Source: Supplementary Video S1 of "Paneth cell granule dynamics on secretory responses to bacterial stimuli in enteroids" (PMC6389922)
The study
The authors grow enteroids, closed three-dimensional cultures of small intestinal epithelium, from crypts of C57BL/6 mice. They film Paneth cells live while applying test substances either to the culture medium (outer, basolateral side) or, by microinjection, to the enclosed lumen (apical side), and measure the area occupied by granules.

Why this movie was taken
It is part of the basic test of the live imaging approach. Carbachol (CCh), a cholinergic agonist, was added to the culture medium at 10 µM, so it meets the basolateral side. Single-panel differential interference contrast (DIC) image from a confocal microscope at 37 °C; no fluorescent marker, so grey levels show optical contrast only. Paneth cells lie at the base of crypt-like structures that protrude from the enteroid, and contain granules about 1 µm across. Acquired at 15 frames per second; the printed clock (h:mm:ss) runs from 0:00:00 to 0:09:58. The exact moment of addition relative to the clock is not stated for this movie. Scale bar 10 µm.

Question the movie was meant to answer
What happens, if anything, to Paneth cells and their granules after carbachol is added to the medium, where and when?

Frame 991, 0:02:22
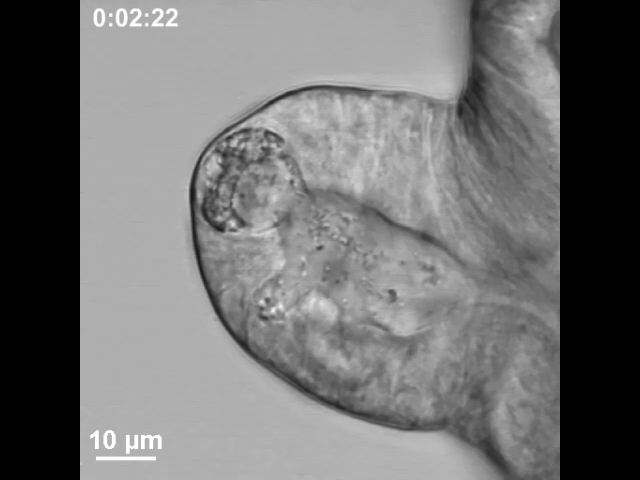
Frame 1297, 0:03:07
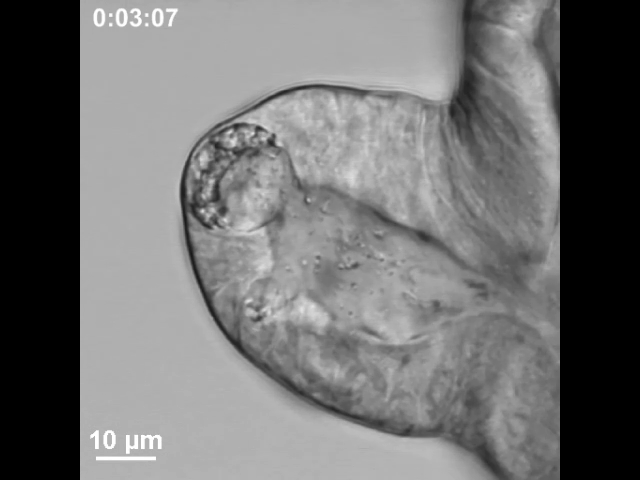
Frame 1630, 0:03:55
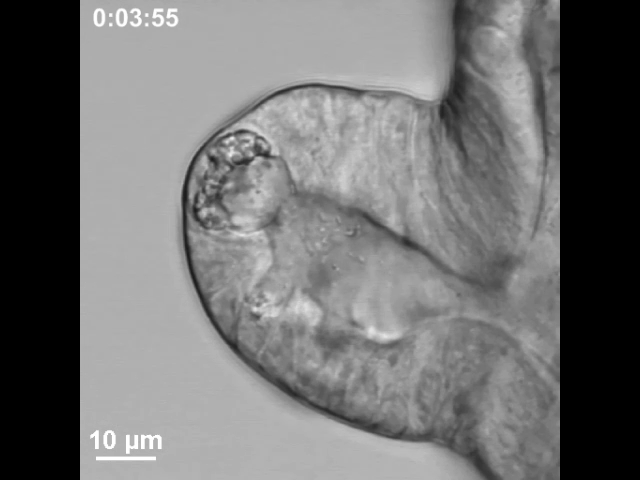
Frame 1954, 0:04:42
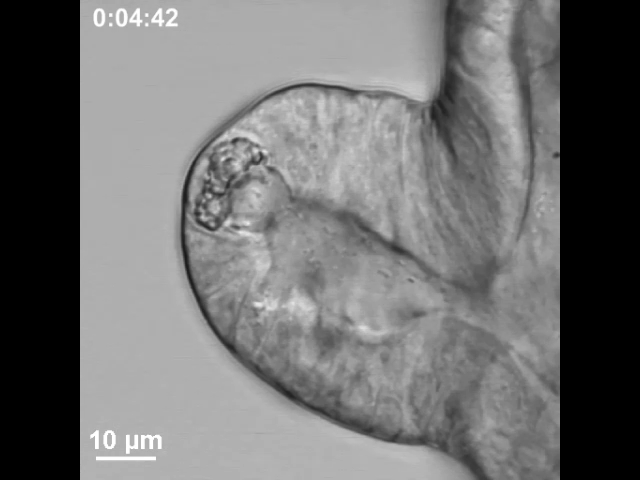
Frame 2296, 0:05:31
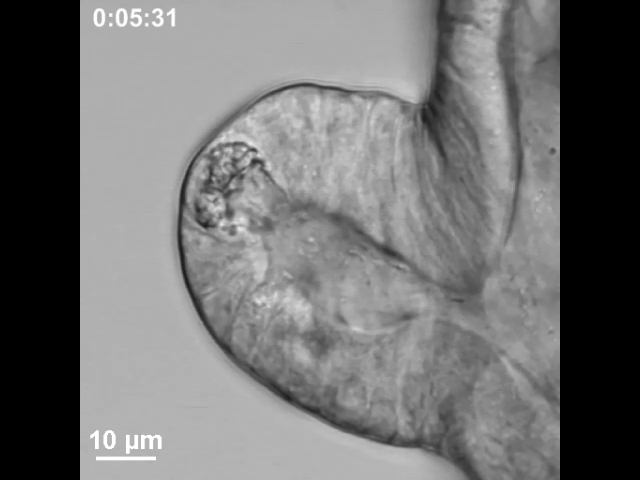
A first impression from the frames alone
The degranulating Paneth cell swells before it shrinks, around a dome about 10 µm wide that bulges into the lumen. Seen: the loaded store spans about 14-15 µm at 0:00. By about 2:51-3:08 granules plus the smooth clear dome together span about 18 µm, although the granule-occupied part has fallen. The dome then loses its rounded edge between about 4:50 and 5:31 and the outline contracts. Established: in other exocrine cells, granules can fuse sequentially with one another and with the plasma membrane, and secreted content hydrates. Inference: granule loss and delivery to the lumen may be separate steps, with secretion held for minutes in a giant fused compartment. If so, granule area would overstate early release. Cytoplasm, or a neighbouring cell or lumen overlapping the cell, could look similar in one DIC plane.

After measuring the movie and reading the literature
Emptying Paneth cell forms a draining pocket
In one of two large Paneth cells filmed after carbachol, a clear pocket grew inward from the cell's tip while its outline widened, and particles then drifted out of the pocket into the lumen more than a minute before its edge was said to open; why the pocket forms was not tested.

Carbachol makes Paneth cells empty granules into the enteroid lumen. The first reader saw one cell swell around a clear dome and proposed that secretion is held for minutes in a giant fused compartment.

The limits come first. This is 1 of 2 large Paneth cells in the only movie of early carbachol. No dye, membrane label or z-stack exists for it, so fusion and continuity with the lumen are untested. Outlines and lip positions were read by hand, once.

The clear region is real. It appears at about 1:34-1:47 and grows inward. Granules plus clear area measure 174 µm² at the start, 153 at 1:00, about 243 at 3:30 and 175 at 4:50, while granule area falls to about 90-99. A kymograph agrees on the widening. The peak depends partly on where the mouth is drawn.

Much of the description changes. The outline shrinks before it grows. Contraction starts near 3:33, with a recoil of the bud edge, and the outline is back to its starting area by 4:50. The clear region does not bulge: at 8 of 8 times its edge lies 1.0-4.4 µm behind the line between its neighbours' tips. The store takes over a basal strip and bud-edge-to-apex length barely changes, so whole-cell swelling is not shown.

A pocket sealed until 4:50 is contradicted. From 2:46 to 5:00, 15 tracks cross outward and 0 inward; shuffled frames give about 1.7 outward. One particle can be followed by eye from inside past the lips at about 3:28, before the recoil. The earlier crossings are weaker: the clearest, at 2:48-3:07, began at the lip itself. From 1:40 to 2:45 there were none, but flow was slow. A brightness step across the mouth persists. A closed phase ending between 2:46 and 3:27 therefore stays possible.

The best reading is a pocket left by exocytosis that drains into the lumen. Whether granules fused with one another or with an infolding apical membrane cannot be told. A changed section as the bud moves may explain part of the enlargement. The second large cell does not show a clean pocket, and the other movies cannot test it.

The source paper's text, Figs 2 and 5 and supplement do not mention the pocket; Fig. 2a skips from 1:00 to 5:00. Post-exocytic spaces up to 12 µm are known in pancreatic acinar cells (PMC7469629). What is left as new is the time course in one Paneth cell.

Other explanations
Sealed giant compartment until 4:50 (first reader): contradicted for particles in this plane by crossings from 3:27 and probably from 2:46. Sealed until somewhere in 2:46-3:27: about 15%. For it: 0 crossings at 1:40-2:45, a brightness step at the mouth, and contraction with faster outflow near 3:33. Against: little flow anywhere then (median axial speed -0.06 then 0.06 µm/s, later 0.12-0.22), so no crossings were expected.
Single granules fusing with an apical membrane that folds inward, without granule-to-granule fusion: not separable in DIC; about 30%.
Out-of-plane lumen, or a changed section as the bud moves up to 6 µm: about 15% as the whole explanation, about 30% as a contributor to the area gain.
Cytoplasm or an apical bleb: about 10%; particles streaming out and an edge behind the lips are against it.
Nucleus or neighbouring cell: under 3%.

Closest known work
Nearest: PMC7469629 (passages read): pancreatic acinar cells secrete by compound exocytosis, forming Ω-shaped post-exocytic structures that can detach as vacuoles up to 12 µm across. Same: a large post-exocytic space after a secretagogue. Different: other cell type, and closed, detached vacuoles there. Left as new: the time course of one such space forming, and particles leaving it, in one Paneth cell; that it forms by the same mechanism is not shown.
PMC6389922 (opened): source; apex-first release, no pocket.
PMC12866826 (passages read): carbachol-triggered compound exocytosis in colonic goblet cells; not Paneth cells.
PMC6155010 (passages read): two-photon Paneth cell degranulation by CpG; no pocket in the passages read.
PMC6754373 (passages read): VAMP8 and goblet mucin release; background.
PMC6023832: abstract only, in search results: giant vacuoles in acinar cells.
Older electron microscopy of stimulated Paneth cells could not be reached, so absence of a match is weak.

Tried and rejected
Motion maps could not settle whether the mouth is open. Zero crossings at 100-165 s was not taken as closure, because flow was slow. Bulging was tested against the lip-to-lip line and rejected (8 of 8 times). Whole-cell swelling was not supported by bud-edge-to-apex length. A matching pocket was sought in the second S1 cell and in S4-S7: none clear. Particles in the lumen at 0:34-0:51 could come from any of the Paneth cells or be debris, so they are not used as proof of early release from this cell. Not run: lip-position sensitivity and repeat tracing; the last call was kept for handing in.

